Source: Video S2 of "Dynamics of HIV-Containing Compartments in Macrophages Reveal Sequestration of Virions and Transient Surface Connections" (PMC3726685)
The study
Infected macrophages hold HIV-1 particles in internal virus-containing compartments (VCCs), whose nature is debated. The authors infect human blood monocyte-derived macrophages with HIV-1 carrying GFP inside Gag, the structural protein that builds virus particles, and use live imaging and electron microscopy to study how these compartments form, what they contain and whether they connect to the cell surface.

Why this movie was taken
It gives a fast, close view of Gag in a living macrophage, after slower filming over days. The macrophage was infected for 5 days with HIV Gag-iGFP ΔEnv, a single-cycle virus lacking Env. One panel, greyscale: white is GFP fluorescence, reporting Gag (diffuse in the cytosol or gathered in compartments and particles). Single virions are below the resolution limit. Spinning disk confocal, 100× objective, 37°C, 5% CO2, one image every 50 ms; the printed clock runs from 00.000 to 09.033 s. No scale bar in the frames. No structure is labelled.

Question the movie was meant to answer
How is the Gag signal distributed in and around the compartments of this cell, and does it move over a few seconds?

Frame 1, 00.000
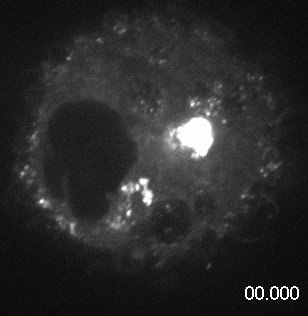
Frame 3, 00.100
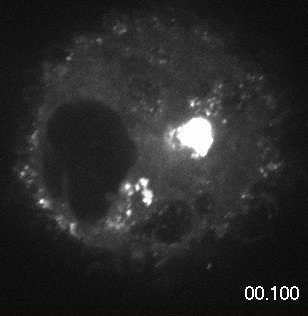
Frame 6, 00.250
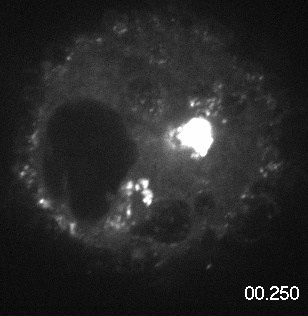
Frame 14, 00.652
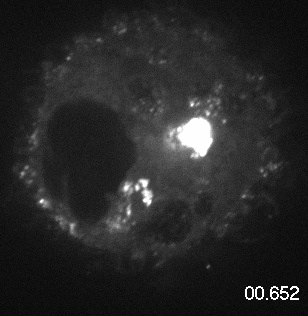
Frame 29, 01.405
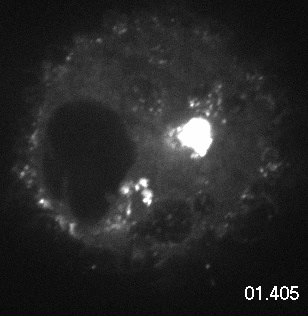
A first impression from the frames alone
Gag in one small compartment behaves like a fluid suspension while Gag in adjacent beads is almost frozen. Seen: the compartment nearest the nucleus has a different pattern in almost every sampled frame (condensed, spread, dim-centred, two-lobed), while the tiny middle bead and the elongated lower bead group keep their shape and place. The notes measured a pattern half-time of about 50 ms, a total signal within about 6% and a nearly fixed centre. Established: a virion-sized particle in watery fluid can cross a sub-micrometre space in tens of milliseconds. Inference: the particles or clumps are probably untethered in a lumen of low viscosity, and the still neighbours differ in packing, tethering or maturation stage. The background does not predict such a sharp difference between compartments lying side by side.

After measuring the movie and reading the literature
Virus material swirls in one compartment, less in neighbours
In one living HIV-infected macrophage, viral Gag protein inside a compartment about one micrometre wide rearranges within about a tenth of a second while some bright neighbours barely change, an example of the loosely filled and packed compartments that the authors already reported from this same movie.

What is missing comes first: there is no membrane marker, no electron microscopy of this cell, no perturbation and no second movie fast enough, so the cause of the motion is untested. Everything below is one cell filmed for nine seconds.

HIV-infected macrophages store virus in internal compartments. The first reader saw Gag in the small compartment nearest the nucleus reshuffle in every frame while beads beside it looked frozen, and proposed untethered particles in a watery lumen.

The fast compartment is real. After photon noise is removed its pixels fluctuate by 0.27-0.30 of signal, steadily through the movie. Patterns halve in about 50 ms, the centroid decays in about 0.13 s, and total and outline stay nearly fixed.

The frozen neighbours are partly confirmed: 3 of 5 are clearly calmer, one is intermediate and visibly reshapes, and the tiny middle bead is too small to judge, because the fast compartment shrunk to its size would look nearly as still. Saturation limits the lower part of the elongated group. Nor is the fast compartment unusual: 6 of 6 other round compartments measured decorrelate quickly, though in one of them the fluctuation hardly spreads.

The best explanation is a part-filled compartment with moving particles or clumps beside fuller ones. Electron microscopy of this construct shows a similar-sized compartment with loosely scattered virions. In-plane rotation of the organelle does not explain the abrupt changes; out-of-plane tumbling remains open.

The watery part needs correction. Two methods put the fast compartment near 0.2-0.4 um2/s, against 4.6 for a free virion in water. None of 7 compartments reaches the free-virion simulation, but some lie only about 5-15 times below it, and faint fast particles may be missed. Clumping, tethering, crowding or viscosity could each slow the motion, and scattered virions in the electron micrograph speak against clumping.

The paper already reports the contrast. Its text cites this very movie for sparse compartments with fast Gag structures and dense, still ones, and discusses free movement, packing and tetherin. Figure 1B seems to show the same cell with both types marked; Figure 2 shows no recovery after bleaching; Figure 3 counts types by movement; Figure 6 shows a sparse one becoming denser. Figure 4 and S4 were not opened. Other papers opened do not show this motion in the passages read. What remains is a rough speed estimate from one cell.

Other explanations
1. Whole organelle tumbling or deforming, about 8%. For: no membrane marker; rotation of a 0.5 um sphere in water would take of order 0.1-0.25 s (calculation); best in-plane rotation lifts consecutive-frame correlation from 0.54 to 0.65. Against: rotation matching lifts unrelated frames to 0.53 by chance, and in the 30 consecutive pairs with low correlation it reaches only 0.43, so in-plane rotation does not explain the abrupt changes. Cytoplasm is far more viscous than water (established). Out-of-plane tumbling and deformation are untested.
2. Gag tethered to, or moving with, the limiting membrane, about 5% alone. For: tetherin is present in such compartments. Against: fluctuation fills A's whole disc. Long tethers may slow particles.
3. Noise, focus, bleaching or saturation for A, under 2%. Against: local, noise-subtracted, constant over time.
4. Neighbours' stillness is optical or display-made. Undecided for B; limited for E (small) and D2 (45% saturated); unlikely for D1.
5. Free GFP inside the lumen. Figure S1F shows a GFP band in infected cells, and Figure S2 finds no free GFP in the cytosol. Free GFP would be far too fast and smooth to give discrete patches lasting 50-100 ms (established), so unlikely.

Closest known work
Nearest: PMC3726685 (source, opened): same movie, same contrast between motile sparse and immobile dense compartments, same explanation. Left as new: only decay times, a rough diffusion estimate and the graded range among compartments in one cell.
PMC3751737 (opened, passages): Gag-GFP in macrophage compartments appears stable for over an hour and more mobile after latrunculin; no sub-second lumen motion in the passages read.
PMC2267008 (opened, passages): Gag compartments move to T cell contacts; no lumen motion in the passages read.
PMC5298340 (opened, passages): virus-like particles reach the compartment over minutes to hours; images every 2.5 min.
PMC11607699 (opened, passages): tracks Gag and late endosomes outside the lumen.
PMC7365954 (opened; searched words gave no match).
PMC4081785 (not opened, abstract opening only): tetherin in macrophages.

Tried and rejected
Duplicate frames and drift. Noise-only fluctuation: cytosol control gives zero fast signal. Saturation as sole cause of the calm D group: rejected, with few pixels. Tiny bead B as a still control: rejected, too small. Free virions in water: rejected for A by two methods. In-plane rotation of A: does not rescue the low-correlation frame pairs. Repeat in other movies: sampling too slow. My earlier count of 'at least 8' other moving compartments is narrowed to 6 measured, and the 13-29-fold slowing is kept only for A by one method.

